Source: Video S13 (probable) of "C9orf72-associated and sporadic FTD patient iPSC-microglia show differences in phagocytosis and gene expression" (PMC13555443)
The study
The authors make microglia from human induced pluripotent stem cells of healthy donors, patients with sporadic behavioural variant frontotemporal dementia, and patients carrying the C9orf72 repeat expansion, and compare their pathology, functions and gene expression.

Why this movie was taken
It is part of a phagocytosis assay run on each cell line, with or without 24 h of serum starvation beforehand. This one is probably line Ftd_5, a C9orf72 expansion carrier, not starved; the candidate videos are all from carriers, but line and starvation are unsure. Cells are in serum-free medium with zymosan particles carrying a pH-sensitive dye (pHrodo; red/orange, brighter when acidic). Single panel: brightfield with red overlay, IncuCyte, 20x, one image every 30 min, clock printed from 0 to 7 h. Scale bar 200 µm; field 0.53 x 0.40 mm.

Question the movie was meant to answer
Do these cells take up the particles, and how do the red signal and the cells look over time?

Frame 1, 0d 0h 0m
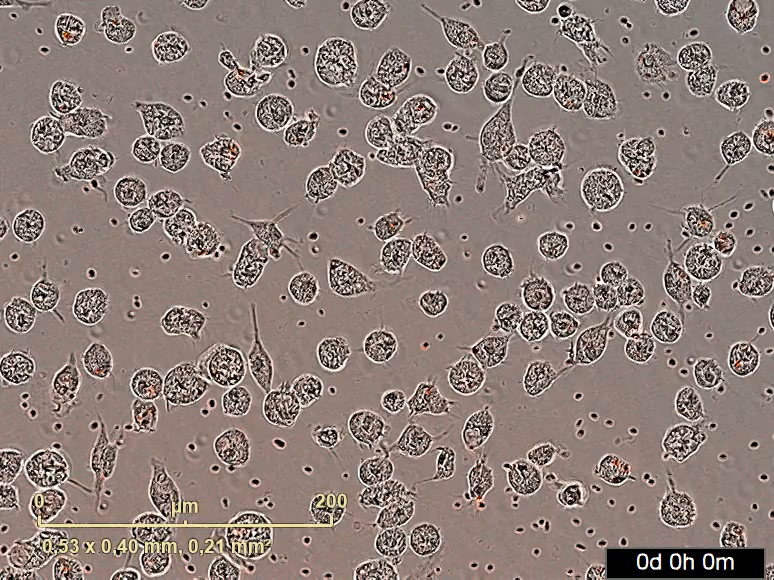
These are human iPSC-derived microglia, the brain's resident phagocytes, probably from a C9orf72 expansion carrier, offered zymosan, the glucan- and mannan-rich wall of yeast. In macrophages and microglia, receptors such as Dectin-1 and TLR2 recognise zymosan, actin drives a membrane cup around the particle, and the sealed phagosome fuses with endosomes and lysosomes while the V-ATPase pumps in protons. Because pHrodo brightens as pH falls, its signal mainly reports particles in acidifying phagosomes, so the assay reads binding, engulfment and acidification together rather than uptake alone.

At the start, most cells are round, granular and 20–30 µm across, singly or in small clusters. A minority are spindle-shaped or extend one or a few processes, and many bear fine spikes, probably filopodia or retraction fibres. The rounding could reflect loose attachment, serum-free medium or an amoeboid state; one frame cannot separate these. Many small dark bodies, the right size for zymosan, lie free between the cells, nearly all with little pHrodo signal, as expected at neutral pH. Small pHrodo spots already mark some cells, so a little uptake probably occurred before the first image, although autofluorescence or surface-bound particles could contribute. Most of the meal remains uneaten.

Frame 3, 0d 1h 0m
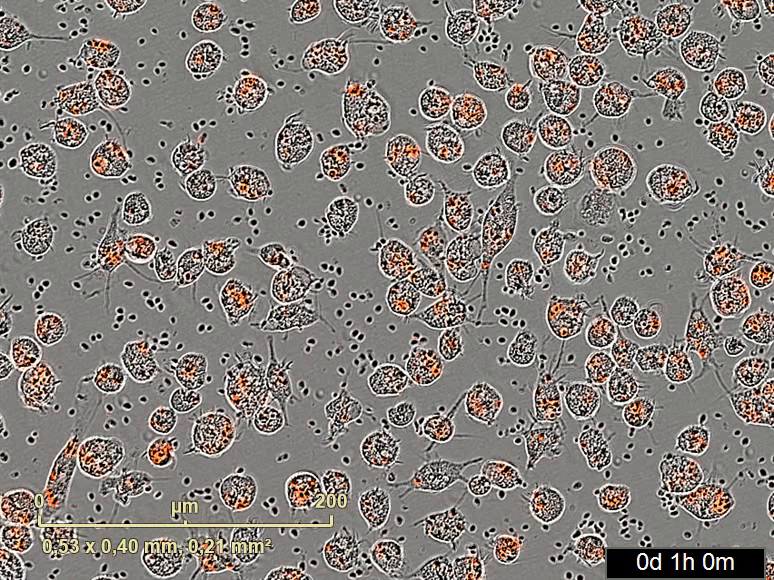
Within an hour the microglia have engulfed and begun acidifying zymosan across most of the population. By 30 min many cells hold pHrodo patches, often on one side. By 1 h the signal lies in several spots within many cells and covers about 60% more area, probably as separate phagosomes lose pH while they fuse with endosomes and lysosomes. Free particles a few micrometres away stay dark, so the signal follows the cells' acidic compartments rather than zymosan alone. The uneven background at 0 h, fainter at 30 min, makes brightness comparisons with those frames rough.

The meal arrives within the first half hour: free zymosan on the floor of the dish rises more than threefold by 30 min, so most was probably still sinking at 0 h. By 1 h its number is already falling, by about a third, as the cells begin to outpace settling. Some cells carry particles at their margins, consistent with binding before engulfment. Round and spindle-shaped cells both contain signal, so rounding does not prevent uptake. Cells have shifted and regrouped, but most remain round and spiky, and a few still show little signal.

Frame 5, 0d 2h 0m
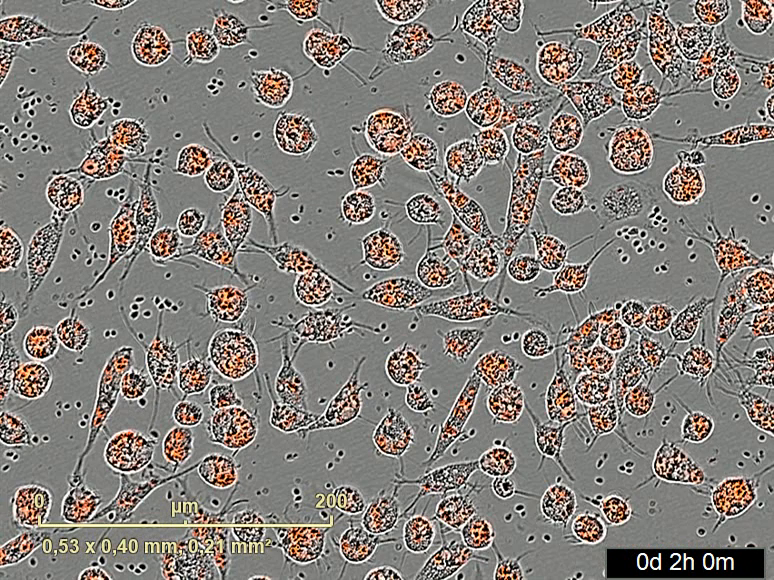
The microglia are clearing the zymosan from the spaces between them. Free particles fall only slightly by 1 h 30 min, then to less than half the 1 h number by 2 h, while pHrodo signal spreads from a few spots to many spots through most cell bodies and nearly doubles in area. This pairing supports uptake followed by acidification rather than mere drift of particles. The remaining particles lie mostly in patches in gaps, so the cells' reach probably begins to limit uptake.

Many cells also elongate into spindles or extend long processes, mostly between 1 h 30 min and 2 h, and spindles carry signal along their bodies. The initial rounding was therefore at least partly reversible, fitting incomplete attachment, although Dectin-1 or TLR2 signalling to actin could also drive spreading. Movement and spreading probably bring new particles within reach.

One pale, granular cell stays put with very little signal beside uneaten zymosan. It could be a poor eater, a thin spreading cell or a dying one; these frames do not separate them.

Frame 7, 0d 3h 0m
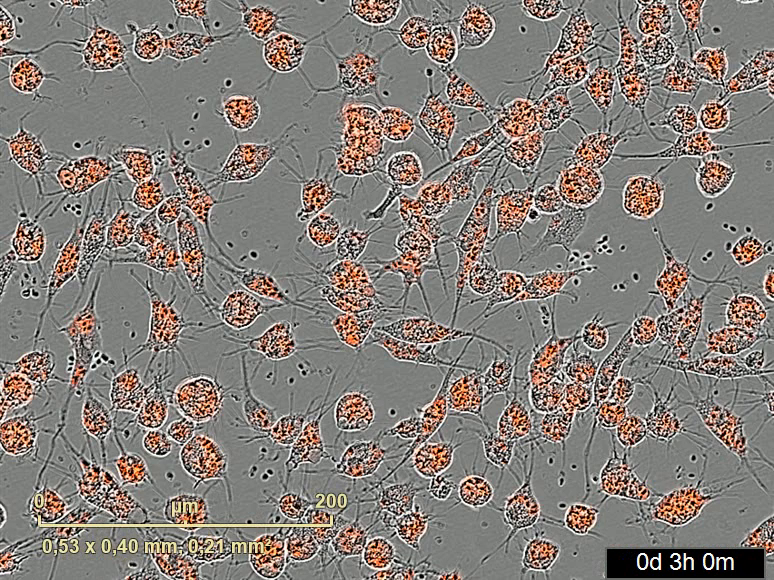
The microglia finish most of the meal and fill with acidified zymosan. Free particles, still common in gaps at 2 h, fall by about 70% to fewer than a tenth of their 30 min number by 3 h. Over the same hour the area of pHrodo signal grows by about half, and most cell bodies come to hold many spots. Late uptake and further acidification of phagosomes already inside probably both contribute, and piled-up cells exaggerate brightness. A patch near one edge also disappears, but the imaged field moves by about 27 µm between 2 h 30 min and 3 h and carries that ground out of view, so its loss says nothing about feeding.

The cells also reach out and gather. More of them bear long, thin processes, and several pack into tight clumps, opening bare ground elsewhere. Adhesion and spreading, chemoattractants from feeding cells or pulling through contacts could each contribute; the movie cannot rank them.

The pale cell beside uneaten zymosan flattens by 2 h 30 min and extends tapered processes by 3 h, so it is probably alive, spreading and a poor eater.

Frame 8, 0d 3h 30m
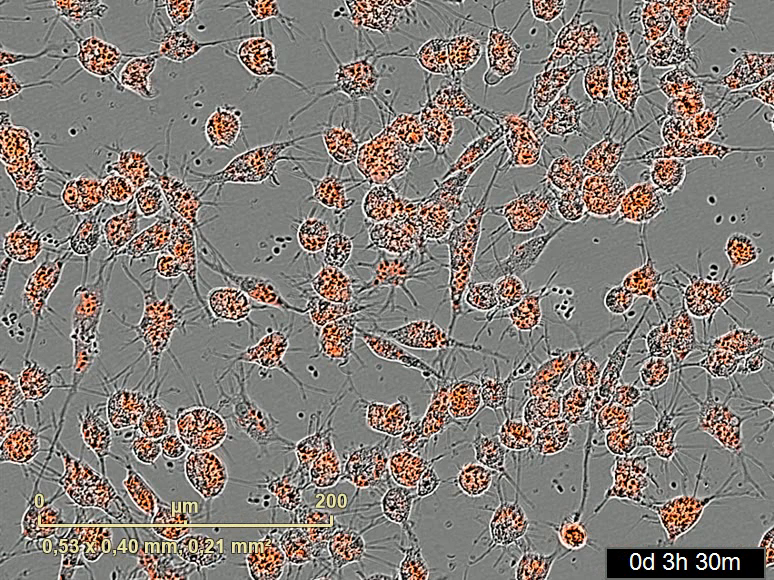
The microglia have largely finished eating and are mostly processing what they hold, while a few still work on the leftovers. pHrodo signal fills cell bodies about as fully as at 3 h with no clear rise, so phagosome acidification may be nearing its plateau. Particles near one cluster have largely gone, but other small patches persist. About eight particles that flanked a spindle-shaped, signal-bearing cell now lie over its body, still dark, so they are probably in contact with its surface but not yet in an acid compartment.

One feeding cell that had stretched toward a patch draws in its long body and becomes compact. The patch now lies about 25 µm away, smaller, with particles lined up at the tip of a process. That process already touched the patch at 3 h, so the cell may have dragged particles inward as it retracted; macrophage filopodia can reel in prey this way. Fluid drift remains possible.

Elsewhere, cells regroup and alternate between stretched and compact shapes, so spreading is not one-way. The pale, poor eater draws into a spindle with only a trace of signal, strengthening the case that it is alive and that uptake varies between cells.

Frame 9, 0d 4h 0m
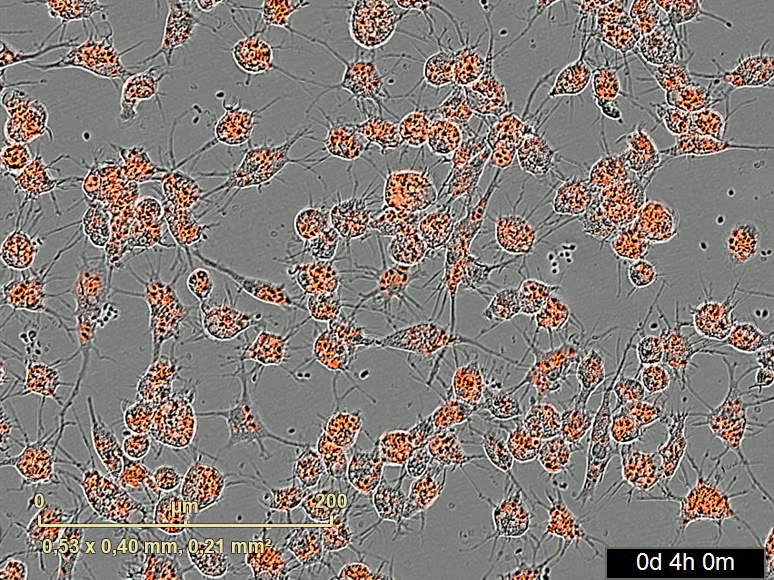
The microglia are now digesting and moving more than eating. pHrodo signal stays about as full as at 3 h 30 min, supporting a plateau in phagosome acidification as prey runs out. The signal cannot show whether the yeast wall is being degraded.

Loaded cells still remodel and migrate. A bright, process-bearing cell leaves its small neighbour and joins a nearby cluster, and another cluster packs more tightly. A compact, bright cell spreads and puts out fine processes, so a full load does not stop actin-driven shape change.

Two meals show contact without engulfment. The particles that lay over the spindle-shaped cell sit beside it again, all dark. The patch at the retracted cell's process tip has shifted about 30 µm away, remaining a loose group of unacidified particles near another loaded, round cell. Fluid drift, or transient pulling by other processes, therefore fits its movements as well as reeling-in does. The pale, poor eater leaves its place; a similar dim cell now sits against a nearby spindle, but a 30 min gap leaves its identity uncertain.

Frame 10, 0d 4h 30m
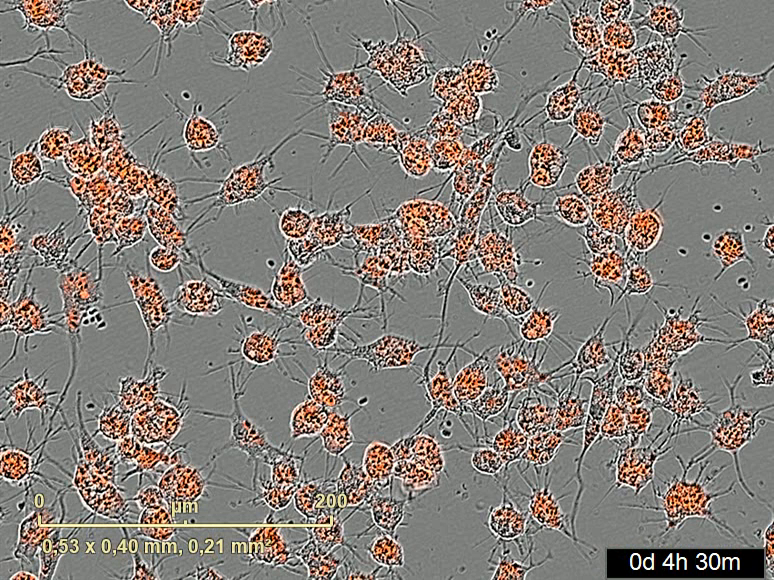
The microglia still take up late prey while acidified phagosomes fill most cells. The loose zymosan patch, adrift at 4 h, falls from about eight visible particles to four. A loaded cell nearby, probably the round one that sat beside it, now bristles with processes; two particles lie at its margin, a third at the tip of one fine process and a fourth a little farther off. This fits capture by a cell that already holds much prey, so a full load does not seem to abolish appetite, although hiding beneath the cell or drift remains possible and no matching new pHrodo spot can be singled out.

A second group of about eight, near the edge of the field, vanishes altogether. A spiky, loaded cell already reached it with processes at 4 h, so it too was probably eaten, unless it drifted off. By contrast, the patch beside the spread, signal-bearing cell persists, so nearness alone does not ensure uptake.

Overall pHrodo signal shows no clear rise, consistent with the acidification plateau. Cells keep regrouping: several clumps pack more tightly, while a long spindle keeps its extended process. Probably motility and adhesion between cells now reshape the culture more than feeding does.

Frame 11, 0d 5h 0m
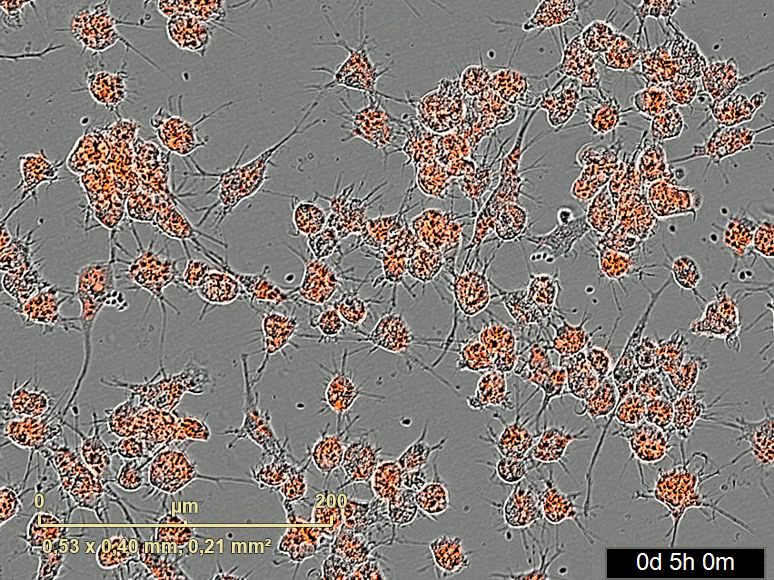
The microglia are mainly regrouping, and uptake remains strikingly uneven between cells. The loaded cell that fed on the loose patch has moved off its margin and left four particles behind. They now lie in a row on the ground where the leftovers lay at 4 h 30 min, so its capture was partial. A flat, process-bearing cell with almost no pHrodo signal now spans the gap beside them and touches a tightly packed, heavily loaded cluster. It could be the earlier poor eater or a cell that emerged from the cluster. Its spread shape suggests that adhesion and actin remodelling can proceed with little phagocytosis, although thinness also weakens its signal.

Another zymosan patch remains dark beside the spread, loaded cell that flanked it before, so contact or closeness still does not guarantee engulfment. A few lone particles appear on nearby ground that was bare, so some prey still drifts or is carried about.

Most cells keep their signal at about the same level, extending the plateau. Several clumps tighten while a spindle reaches further out of its clump, so migration and cell contact continue under full load.

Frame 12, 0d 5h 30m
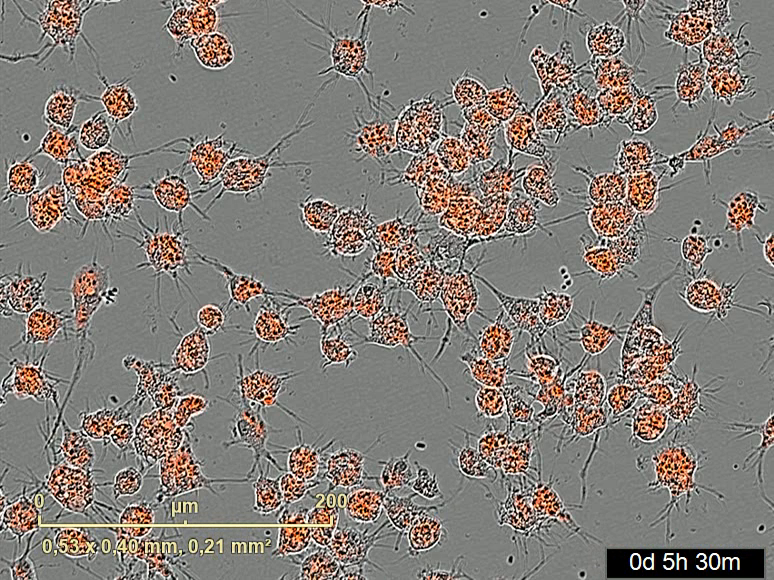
The microglia keep rearranging, and their clumps prove reversible. The tight, heavily loaded clump near the cell still flanked by uneaten zymosan loosens into a smaller core with several separate, rounded, spiky cells around it. Another clump, beside the former position of the flat, poorly loaded cell, also shrinks and splits, while two central groups merge. Earlier tightening was therefore not a steady drift toward aggregation; cell contacts probably form and break as actin-driven protrusion and contraction move the cells. Two long spindles near the merging and neighbouring groups also shorten, again showing that spreading is temporary.

The flat cell has left its gap, and its fate is unclear across 30 min. The row of four particles it lay beside remains dark but has shifted about 25 µm and turned through roughly a right angle. A fine process from a loaded cell now reaches close to it, so a pull through such a process is possible, as is fluid drift. The other patch now sits compactly against its spread neighbour, perhaps bound, but shows no acidification. Most cells keep similar pHrodo signal, so movement continues without obvious loss of the acidified cargo.

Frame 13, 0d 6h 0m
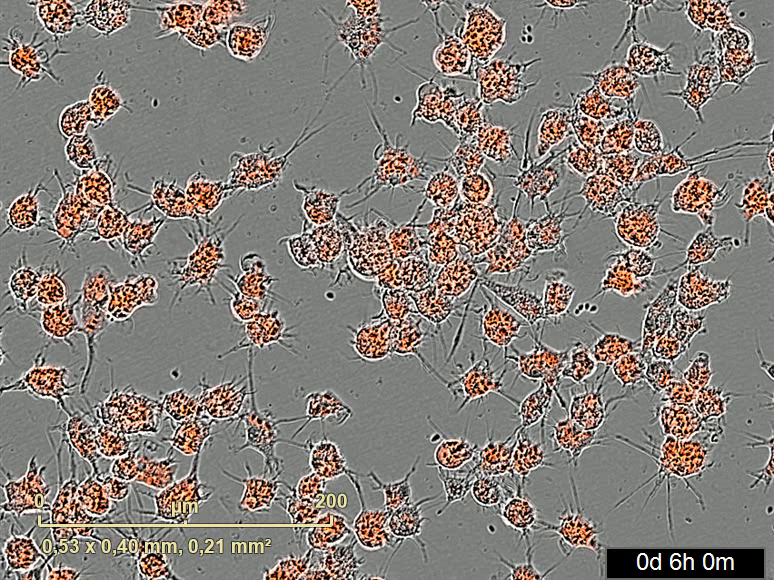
Newcomers probably begin a late zymosan meal that the cell flanking it had long left uneaten. At 5 h 30 min about six dark particles sat against the spread cell. By 6 h one or two loaded microglia have moved into that spot, and only two particles can be made out, pinned at the margin between newcomer and spread cell, which keeps its long process. This supports uneven appetite and continued uptake by loaded cells, but the missing particles could be hidden beneath the newcomers, and their pHrodo signal cannot be traced to this meal.

The row of four left by the flat cell is still dark and has moved by nearly 20 µm and turned again. The loaded cell whose fine process reached toward it keeps a process pointed at it and has moved the same way, so the particles may be towed by that process; drift is not excluded.

Contacts keep turning over: the tight, loaded clump on the same side as the spread cell opens into a looser chain, while central groups pack together. Overall pHrodo signal holds its plateau, so motility continues under full load.

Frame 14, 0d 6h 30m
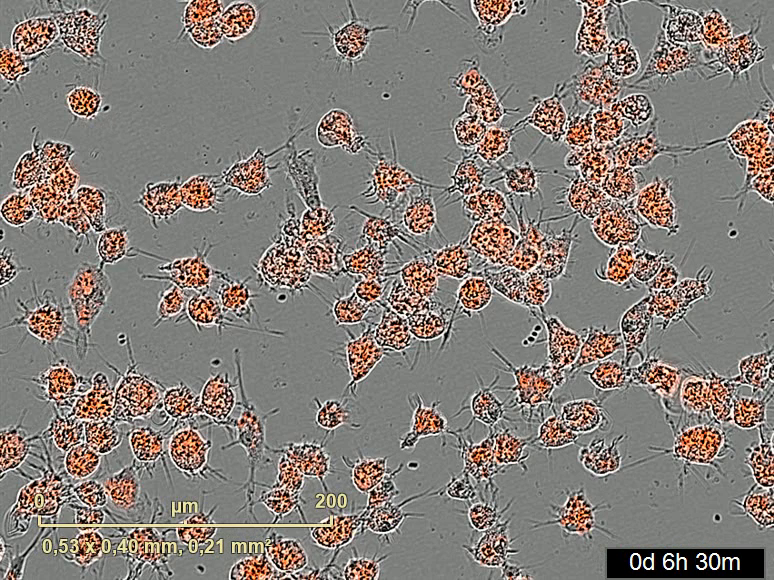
The late meal at the spread cell was probably taken only in part. The loaded newcomers have moved off, and the spread cell now stands alone as a shorter spindle. The ground they covered is bare, but a pair of dark particles lies about 30 µm from the spread cell, where none lay at 6 h, at the tip of a thin process from a different loaded cell. They may be the two that were pinned at the newcomer's margin, released or pulled away. The other four or so did not reappear, so the newcomers probably ate them or carried them off bound to their surface.

The other leftover meal stays uneaten. Its four dark particles have moved about 40 µm and turned, yet they remain in a row, now several micrometres from a loaded cell that points a fine process toward them. Keeping formation suggests that they stick to one another; what moved them is not shown.

Contacts also reverse again: the chain that had opened near the spread cell packs into a tight clump, while the dense central group loosens. pHrodo signal shows no clear change, so cells keep remodelling while retaining acidified cargo.

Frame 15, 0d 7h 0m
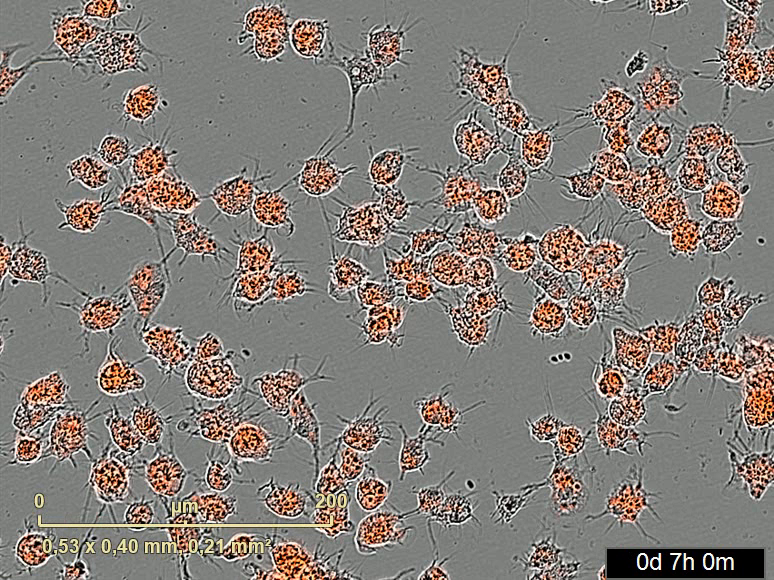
The microglia end the movie loaded with acidified zymosan and still remodelling. The whole population appears displaced together by about 40 µm, which is a shift of the imaged field, not migration, so I judge movement between cells.

On that basis the leftover row has separated from its loaded neighbour: the gap widens from under 10 to about 30 µm while the particles turn again, stay joined and stay dark. Three of the four remain; the missing one may have been eaten or lost. Adhesion to one another now seems likelier than a tether to that cell. Loaded cells have moved onto the ground where the pair of particles lay near the spread cell, and that pair is no longer visible; it may be eaten or merely covered.

The large clump above this row loosens into a looped chain. A flat, process-bearing cell with little pHrodo signal appears between loaded neighbours, and a similar pale cell has left the central group; they may be the same.

pHrodo signal still holds its plateau, so these cells fed and acidified mainly within three hours, then kept their cargo. Without control lines, the movie cannot show whether the expansion alters this.

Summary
Microglia recognise zymosan, engulf it with actin-driven membrane and acidify the phagosome, where pHrodo brightens. At 0 h most cells were round and granular, with only traces of signal. Zymosan was still settling; free particles peaked among the sampled times at 30 min, when many cells already held pHrodo patches, and were falling by 1 h. Between 1 and 2 h more than half of the free prey disappeared while signal spread through cell bodies. By 3 h over 90% of the peak number had gone and most cells were well filled. From 3 h the area of signal stayed within about a tenth of one level, probably because prey ran out and acidification neared its plateau. A few late captures are likely, some of them partial.

Cell shape followed a separate course. Many cells elongated and extended long processes by 2–3 h; by 5 h 30 min to 7 h most were compact again, with short spikes. Clumps formed, loosened and re-formed while cells kept their acidified cargo. No widespread lysis or detachment was evident.

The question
Yes, these cells take up zymosan, and the movie shows this fairly clearly. Signal is nearly absent at 0 h, occupies many cells at 1 h, fills most by 3 h and persists to 7 h, while free particles disappear and those left outside stay dark. Cells go from round to process-bearing, then back to compact and spiky, while continually regrouping.

The answer is partial on mechanism and rate. No actin or V-ATPase inhibitor control is shown, piled-up cells exaggerate brightness, and the background differs at 0 h and 30 min. Shortage of prey may not be the only limit: in another video of the study signal also levels off by about 3–4 h, with many particles still uneaten. The movie cannot show degradation, or any effect of the C9orf72 expansion or starvation, without matched lines.

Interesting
1. Uptake is uneven. A few flat, pale cells carry little signal beside loaded neighbours (3 h, 5 h, 7 h). They could have few receptors, be immature or acidify poorly; thinness also dims signal. I am moderately sure of the difference, less of its cause. Test: track single cells, combine pHrodo with a pH-insensitive label, and stain for Dectin-1, TLR2 and microglial markers.

2. Spreading is transient here. Long processes are common at 3 h but fewer by 7 h, whereas in another video of the study many remain at 7 h. Phagocytic signalling, membrane use during engulfment, recovery from plating or serum-free medium could explain this. I am fairly sure of the trend, unsure of its cause. Test: measure shape with no prey, inert beads or repeated zymosan doses.

3. Contact does not guarantee engulfment. About eight particles lay over one loaded cell at 3 h 30 min, then sat dark beside it until 5 h 30 min; when newcomers covered them, most vanished but a pair was probably left. Another group of eight at 4 h shrank to a joined row of four, then three, moving tens of micrometres between frames with fine processes often nearby. Satiety alone explains this poorly; weak binding, particle adhesion or pulling by processes may matter. Confidence is moderate for the events, low for the cause. Test: add differently labelled zymosan at 4 h and image every minute.

